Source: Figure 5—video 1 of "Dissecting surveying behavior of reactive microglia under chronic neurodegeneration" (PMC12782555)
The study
The authors film acute cortical brain slices from mice infected with the SSLOW prion strain, and from non-infected mice, to examine how microglia behave around neurons during chronic neurodegeneration.

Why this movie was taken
It belongs to the description of contacts between myeloid cells and neuronal cell bodies. The slice is from a SSLOW-infected Cx3cr1/EGFP mouse at the advanced disease stage. Green is EGFP, expressed by myeloid cells, including microglia; blue is Hoechst, a DNA stain the authors use to show neuronal nuclei. Neuronal cell bodies have no marker of their own. This is a single-panel 3D surface reconstruction of z-stacks (per the methods, 10 planes about 2 µm apart, 10X objective), acquired every 5 min for 3 h. No scale bar is visible. Dashed boxes numbered 1 to 5 mark cells chosen by the authors; red arrows mark neuronal somas they point out. Boxes and arrows are overlays. The file looks like a screen recording: the player bar and its clock show playback time, not experiment time.

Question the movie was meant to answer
How do the shape and position of the green cells relate to nearby neurons, and does this change over the recording?

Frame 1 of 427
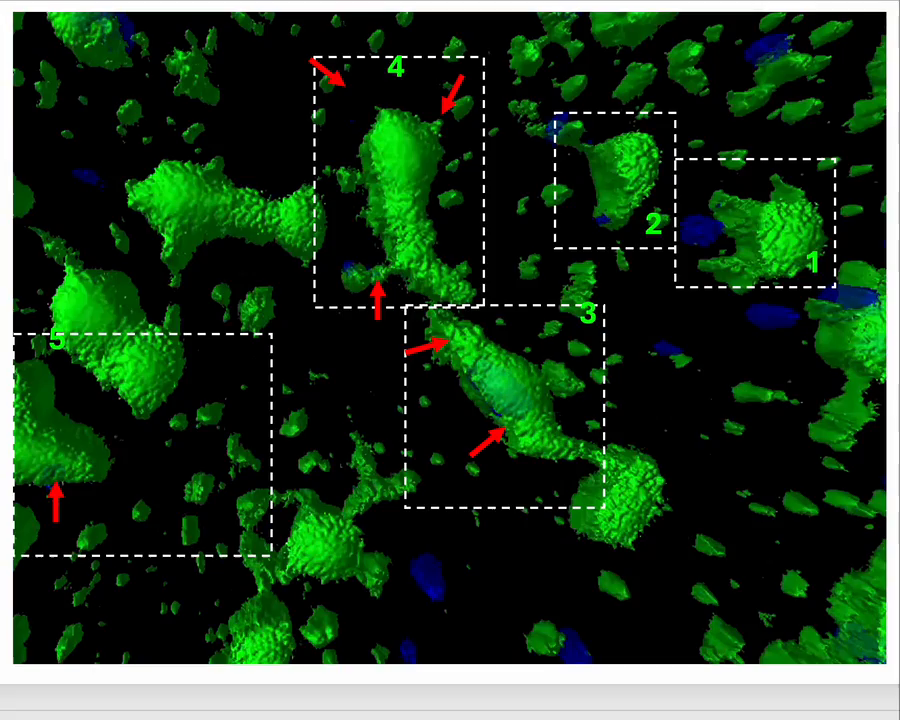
This slice of prion-infected cortex holds myeloid cells, mostly microglia, living among neurons whose cell bodies are unlabelled and can be placed only by Hoechst-stained nuclei or the authors' arrows. In healthy cortex, microglia keep a small, nearly stationary soma and survey by extending and retracting fine branches, which briefly touch neuronal somas and sense signals such as purines. In chronic prion disease microglia become reactive, and other work describes them wrapping their bodies around neurons. The movie asks whether these cells hold such positions or reshape and move between neurons over 3 h.

At the start, the EGFP-positive cells look reactive: bulky bodies with few, short, thick extensions, some elongated or joined to a neighbour. Thresholded surfaces drop thin branches, so the scattered islands are probably process fragments, and ramification is underestimated. Cell 1 sends blunt arms toward a nucleus, forming an open cup, and cell 2 is concave with Hoechst signal near its tips. Cell 4 stretches between arrowed somas. Hoechst shows through the surface of cell 3 and at the edge of cell 5, which could mean a partly enclosed neuron, the microglia's own nucleus, or overlap in depth. One frame cannot show engulfment or movement.

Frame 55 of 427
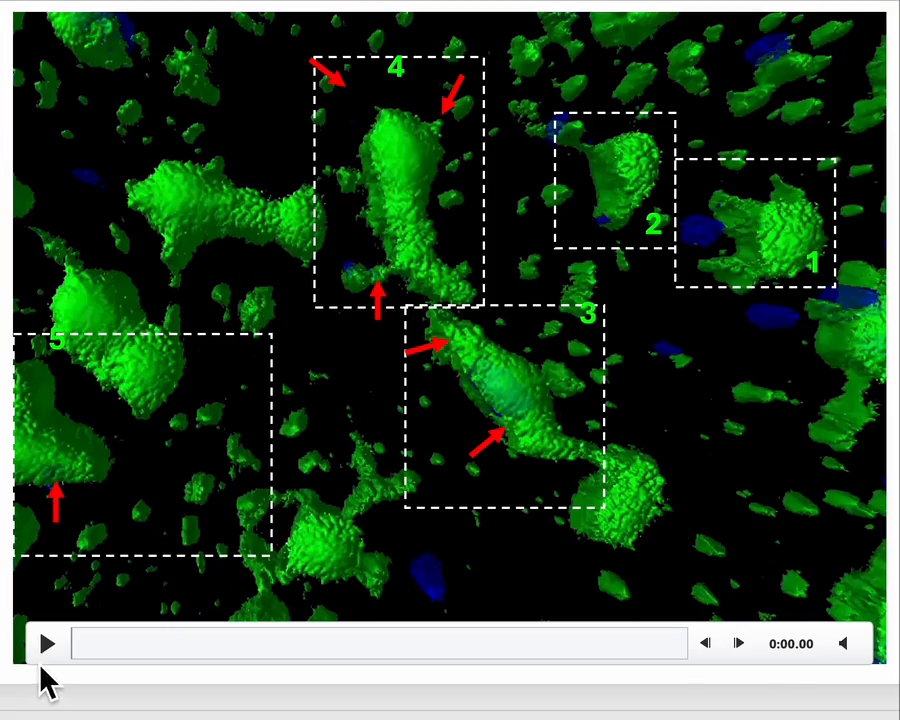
The microglia and the nuclei beside them have not changed: the cup of cell 1, the concave face of cell 2, the stretched body of cell 4 and the Hoechst patch in cell 3 all keep the same outlines. The player clock still reads 0:00.00, so the recording has not started and this is the same first time point. The stillness therefore says nothing about whether these cells hold stable contacts with neurons. Living microglia would be expected to alter at least some of their edges between 5-min samples, because actin-driven extension and retraction of processes works over minutes.

The starting arrangement remains the baseline. Once time advances, a nucleus that travels with the body of cell 3 would probably be the microglia's own, whereas one that stays put while the cell slides past would more likely belong to a neuron.

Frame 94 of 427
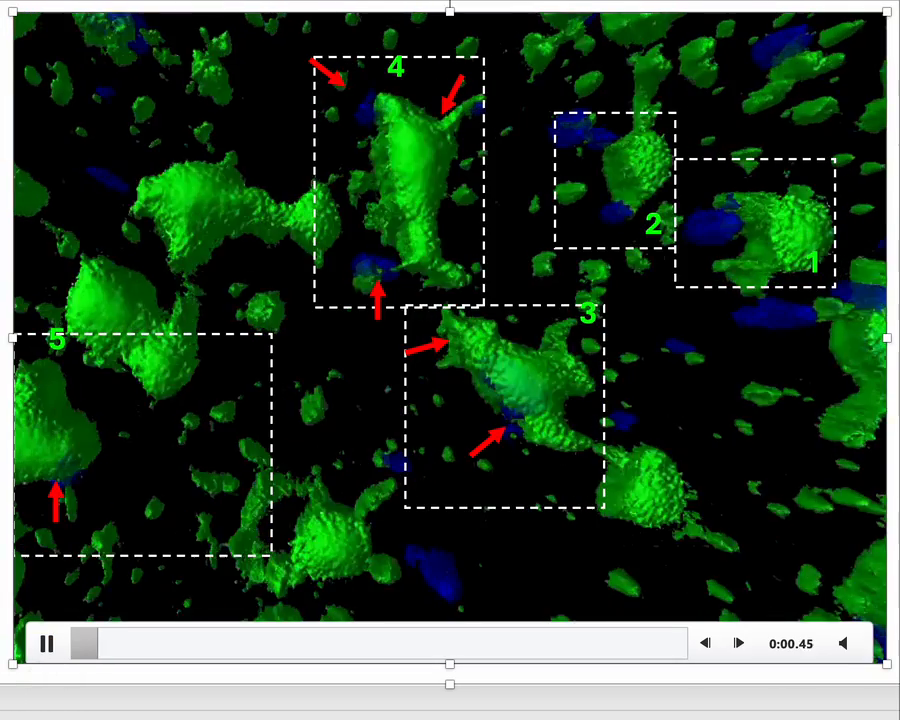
The microglia are now reshaping their edges while their cell bodies stay largely in place. Playback has begun, and if the bar spans the full 3 h, this is roughly 5-10 min of tissue time. On that scale the surfaces update about every 2.5 min, half the stated 5-min step, so true times could be up to twice as long. Cell 4 draws its upper end into two points, one reaching past an arrowed soma. Cell 2 loses its arm toward the upper nucleus and gains one facing away from cell 1, toward the myeloid cell above. Cell 3 lengthens a side process while its bridge to the neighbouring cell thins. Such local extension and retraction probably reflects actin remodelling, though thin bridges can also cross the surface threshold. Cell 1 keeps its cup, with its arm now overlapping the nucleus.

Hoechst objects enlarge and new ones appear across the field, including in the notch of cell 3, probably from dye still loading into nuclei or a depth shift, not nuclei arriving. Hoechst also climbs in the authors' non-infected slice, so the rise need not reflect disease. Cells and nuclei also shift together by about a quarter of a nuclear diameter, which is tissue drift, so the co-travel test I proposed works only after subtracting it.

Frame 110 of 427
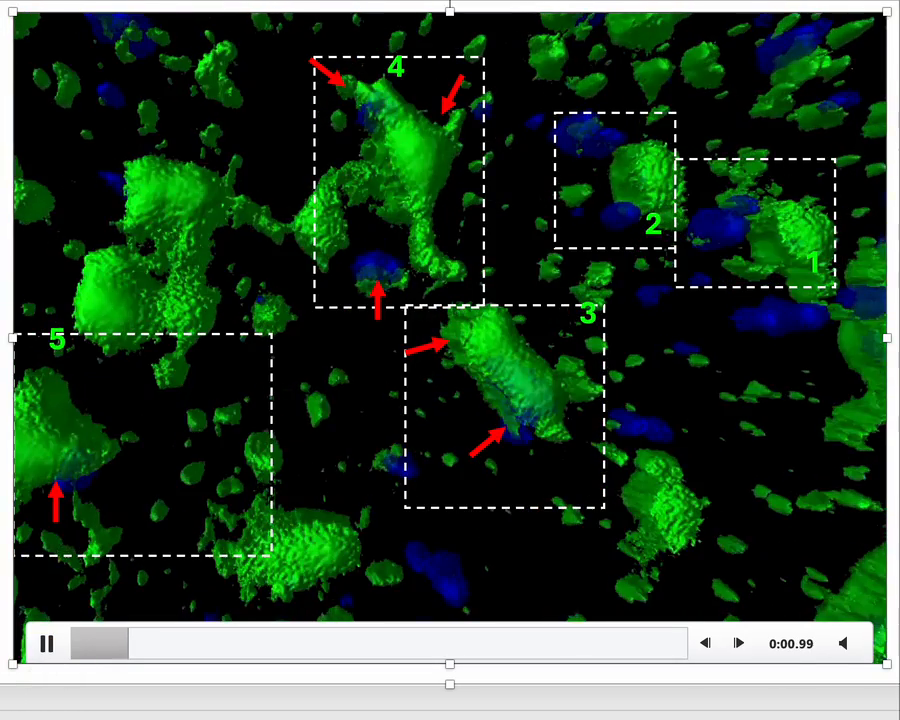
The microglia now remodel whole arms, and each follows its own course while nearby nuclei barely move. If the bar spans 3 h, this interval covers roughly 10 min. Cell 3 loses its bridge to the neighbour and then its side process, ending as a compact rod with a broader upper end against the arrowed soma. The Hoechst object at its lower arrow stays put, which favours a neighbouring, probably neuronal, nucleus there; the patch within the body remains ambiguous.

Cell 4 pushes its upper tip toward one arrowed soma, shortens its opposite point and grows a side arm that reaches the swollen end of the adjacent myeloid cell's bridge. That bridge thins to a thread on its other side, so the swelling now hangs between the two cells. The same neighbour extends an arm that meets the cell below it and thickens while that cell's lower lobe shrinks. Merged surfaces show touching, not fusion, and cannot say which cell owns the swelling.

Simultaneous growth and loss argue against uniform dimming, and suggest locally controlled actin protrusion and contraction, although thresholding may exaggerate abrupt losses. Cell 2 has withdrawn its upper process, and the arms of cell 1's cup are breaking up beside its nucleus.

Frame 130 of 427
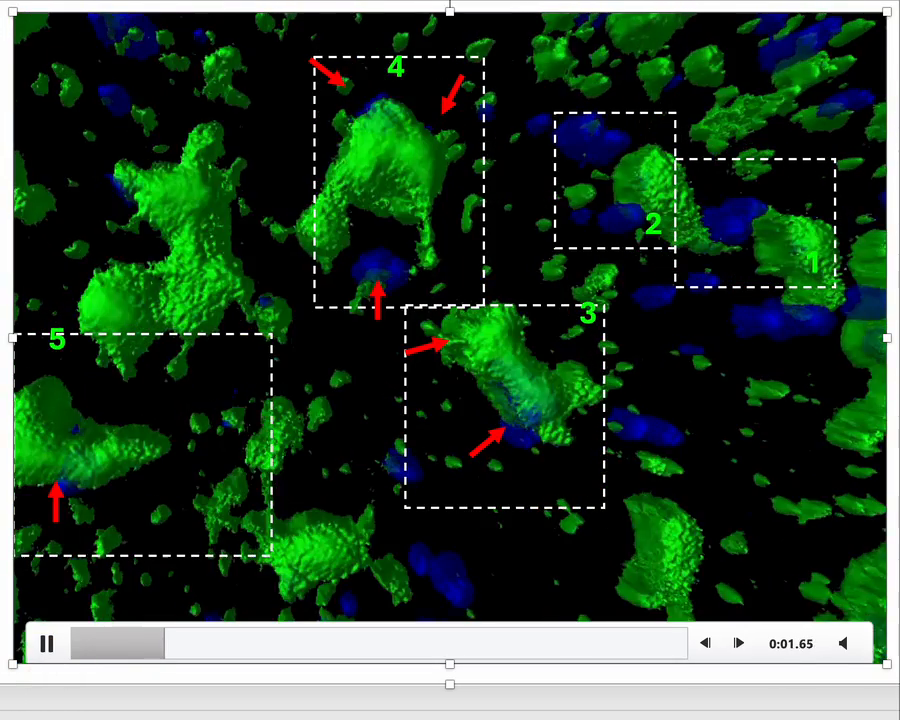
A swelling that began at the end of a neighbour's bridge has become a limb of cell 4, over roughly 10 min if the bar spans 3 h. Cell 4 withdraws its upper tip, exposing Hoechst signal beside it, and broadens into an arch whose new limb is this swelling, while the thread back to the neighbour breaks. The swelling may have been cell 4's own process end all along, linked by a part too thin for the surface; material passing between cells is possible but untested. The other limb thickens beside the arrowed nucleus, then narrows to a thread.

The cell once bridged to cell 3 moves its whole bulk away by about one nuclear diameter after subtracting tissue drift, so some somas here do travel. Cell 3 itself regrows its side process and keeps its lower Hoechst contact. Cell 5 pushes a tapering arm past its arrowed nucleus, and cell 2 sends a process toward the nucleus it shares with cell 1, whose own cup has collapsed into a compact body. Below, an unboxed cell reaches toward a nucleus and withdraws within the interval.

Actin-driven protrusion balanced by actomyosin contraction probably redistributes cytoplasm between limbs. The boxed cells renegotiate contacts roughly in place. Whether each nucleus is neuronal, or any soma is enclosed, remains unproven.

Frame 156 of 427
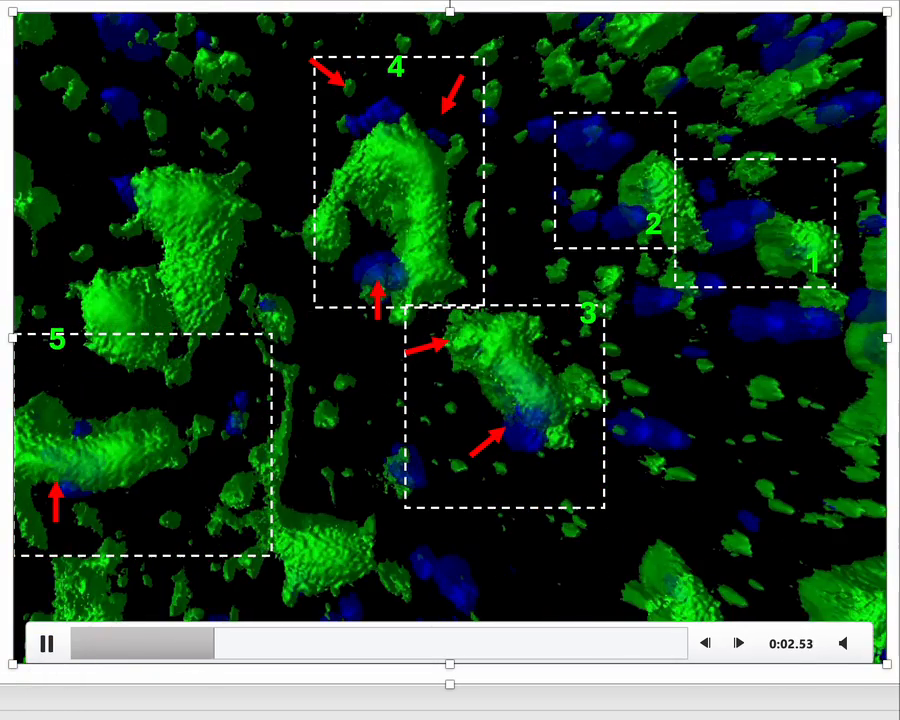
Cell 4 is shifting its bulk along its own arch, from the crown into the limb beside the lower arrowed nucleus. Over roughly 15 min, if the bar spans 3 h, that threadlike limb first swells at its tip, then thickens along its length and overlaps the nucleus edge. Meanwhile the crown thins, uncovering Hoechst signal above, and the opposite limb shortens. Cytoplasm probably flows along a process that had already made contact, driven by actomyosin contraction at the rear; this resembles the first step of soma translocation, but the cell has not left its place. By contrast, the cell that left cell 3 keeps moving off toward the edge of the field.

Below, the unboxed cell joins separate fragments into a long process that then thins, while its second process grows and breaks up. This supports the view that islands can be parts of thin processes.

Cell 5 thickens its arm across its arrowed nucleus, and a second Hoechst body is growing at its opposite edge, so the cell may lie between two nuclei. Cell 3 keeps its lower contact and shows more Hoechst there, which may mean withdrawal but may also be the nucleus still taking up dye. Cell 2 shortens its process toward the nucleus shared with cell 1, so contacts differ in persistence.

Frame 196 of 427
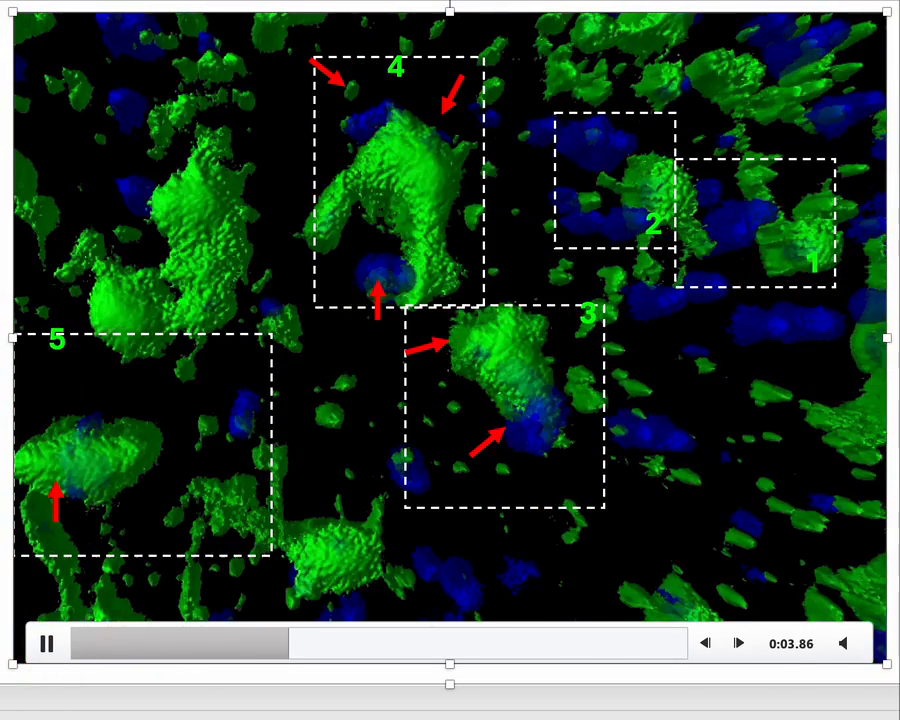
Cell 4 reverses the shift of bulk I described, so the comparison with an early step of soma translocation was premature. Over roughly 20 min, if the bar spans 3 h, its limb beside the lower arrowed nucleus thins to a narrow stalk, then spreads into a small foot and partly refills, while the crown broadens into a peak. The cell probably moves cytoplasm back and forth between limbs by local actomyosin contraction, while staying anchored beside the same nuclei.

Cell 5 shortens its arm and gathers its body over the arrowed nucleus, so this contact outlasts the process. Cell 3 detaches and rejoins its side process before losing it, yet keeps its lower nuclear contact. The upper cell of the unboxed pair briefly sends small arms around a nucleus, then withdraws them but stays against the nucleus edge; its upward process extends, withdraws and partly regrows. The myeloid cell above cell 2 sends a thick process down toward it and pulls back. Arms therefore come and go faster than the cell bodies' positions beside nuclei, though overlap in depth still prevents claims of enclosure.

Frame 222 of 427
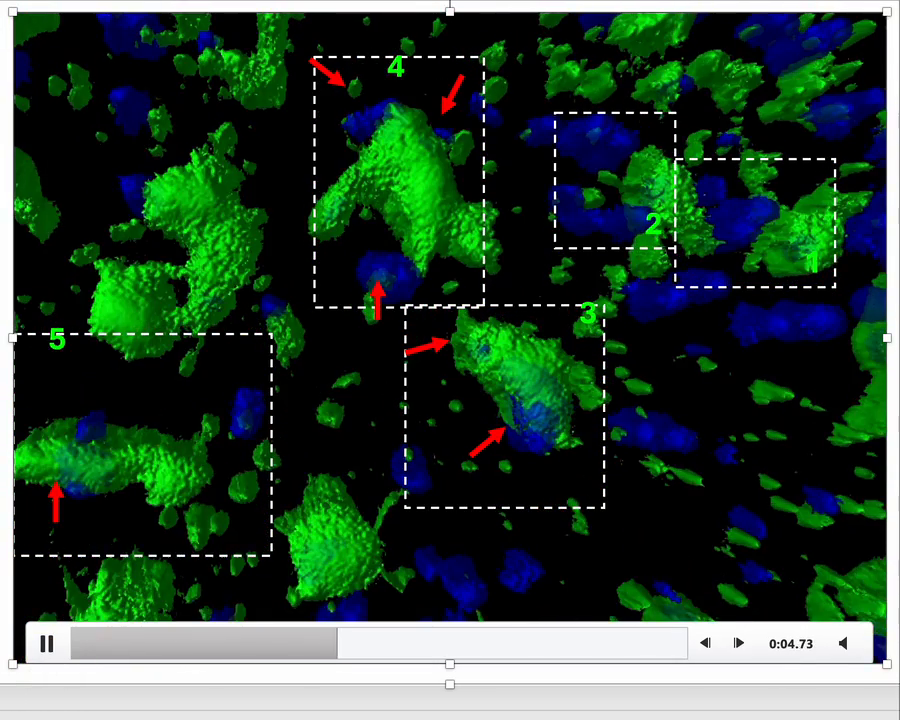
Cell 4 repeats its cycle of reaching and withdrawing. Over roughly 15 min, if the bar spans 3 h, it briefly points a tip toward the upper arrowed soma, and its lower limb thins. The limb then swells along the lower arrowed nucleus and curls beneath it, almost to cell 3, before pulling back to a point at the nuclear edge while a lobe bulges away from the nucleus. The cell probably remodels around a lasting contact, shifting its volume between competing actin-driven protrusions.

Cell 5 retracts slightly, then sends out a thick arm with a swollen end, yet keeps its body over the arrowed nucleus. Cell 3 opens around a Hoechst patch at its upper end, then partly covers it, while spreading beside its lower nucleus; this could be a shallow cup or a thin layer crossing the surface threshold, so enclosure remains unproven. The unboxed cell below loses its sideways extensions and builds a broad peak instead, showing that protrusion can switch direction even away from the arrowed somas.

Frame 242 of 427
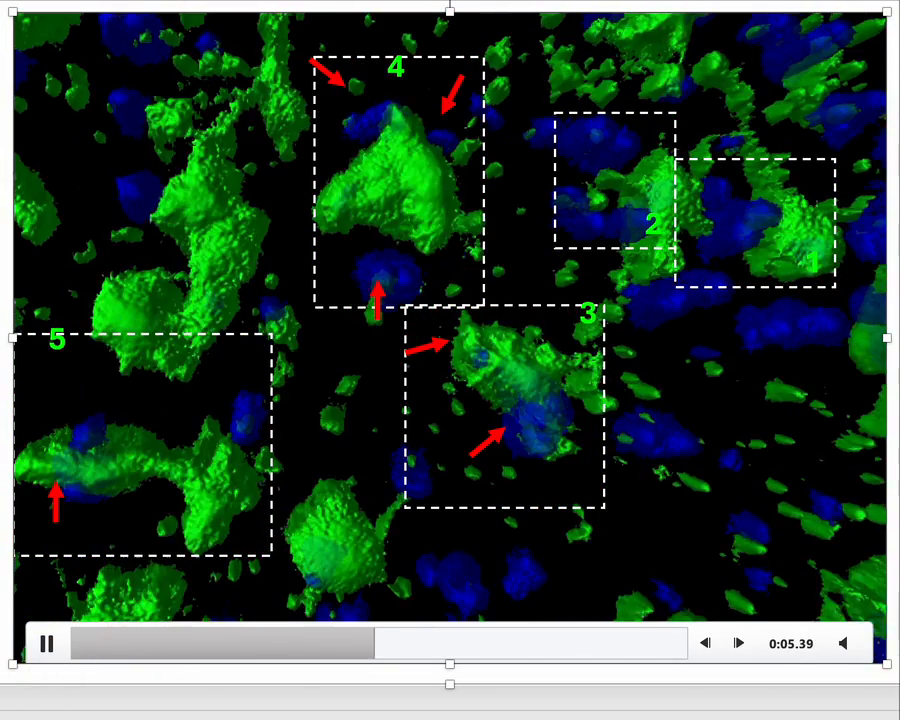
Cell 4 has let go of the lower arrowed nucleus, so my "lasting contact" there was wrong. Over roughly 10 min, if the bar spans 3 h, its limb retracts and leaves a gap of about a third of a nuclear diameter while the nucleus stays put. An arm near the upper right arrowed soma grows, then detaches, and the cell gathers into a compact tent, probably as actomyosin contraction pulls its limbs in.

Cell 5 does the opposite: its arm lengthens, bends and swells into a forked end, one branch pointing toward an unarrowed nucleus. The body over its arrowed nucleus narrows but stays, so cytoplasm has probably moved into the arm without the contact being released.

The myeloid cell above cell 2 extends a process until it meets cell 2, then withdraws it, while cell 1 raises an arm beside a small nucleus. Contact between microglia is thus as short-lived as contact with nuclei.

Cell 3 uncovers most of its lower nucleus, leaving a fragment at the far edge, while its side process breaks up; the nucleus keeps its place, which strengthens the case for a neighbour. The lower cell of the unboxed pair extends and loses an arm within the interval, while the two cells' contact broadens.

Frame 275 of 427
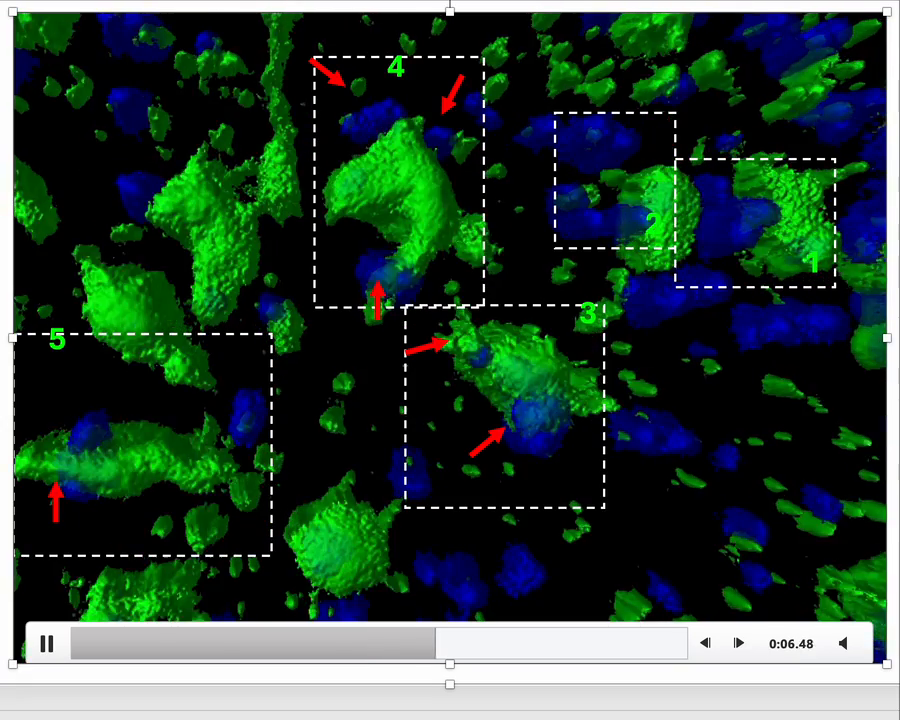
Cell 4 re-establishes the contact it had just released, so its hold on the lower arrowed nucleus is intermittent but repeatedly directed to the same place. Over roughly 15-20 min, if the bar spans 3 h, it first raises an arm by the upper right arrowed soma, then withdraws it as the opposite limb curves down, puts a small foot on the nucleus, thickens across it and narrows again. The nucleus barely moves, so the microglia is doing the reaching. A local cue from the neuron, such as purines, could bring it back, but an anchored cell with few paths open to it could do the same.

Cell 5 loses, regrows and again loses its forked arm end, leaving islands, while its body stays over the arrowed nucleus. Cell 1 broadens and again hollows toward its nucleus, so its collapsed cup was reversible. The unboxed pair separates, the lower cell tapering away, which argues against fusion. Cell 3 extends its side process again and covers only the upper edge of its lower nucleus.

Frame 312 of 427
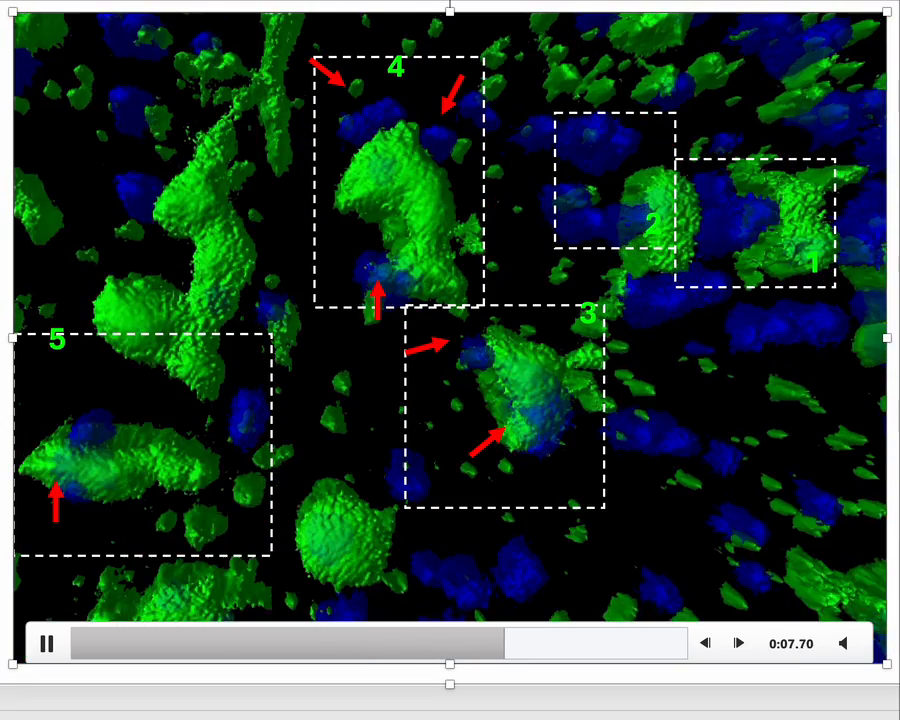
Cell 3 is shuttling its bulk between two neighbouring nuclei. Over roughly 20 min, if the bar spans 3 h, it first withdraws its tip from the upper arrowed soma and spreads down until it covers about a third of the lower nucleus. It then draws partly back as the upper tip returns, and finally spreads down again while the upper tip retracts. Both Hoechst objects stay nearly in place, so the upper patch is also probably a neighbour's nucleus rather than the microglia's own. Contraction at one end coupled to actin-driven spreading at the other could rock the body this way; surface overlap still cannot prove enclosure.

Cell 4 thickens across its lower nucleus, retracts to a thread at its edge, then returns and curls around it, withdraws briefly once more and extends a foot past it. These returns strengthen the case for repeated sampling of one site, though not for a specific neuronal cue. Cell 5 shortens, regrows and again shortens its arm without releasing its nucleus.

The unboxed pair rejoins broadly, while the upper cell extends a process to the long process above. Cell 1 narrows at its waist, deepening its hollow beside the nucleus; cell 2 changes little.

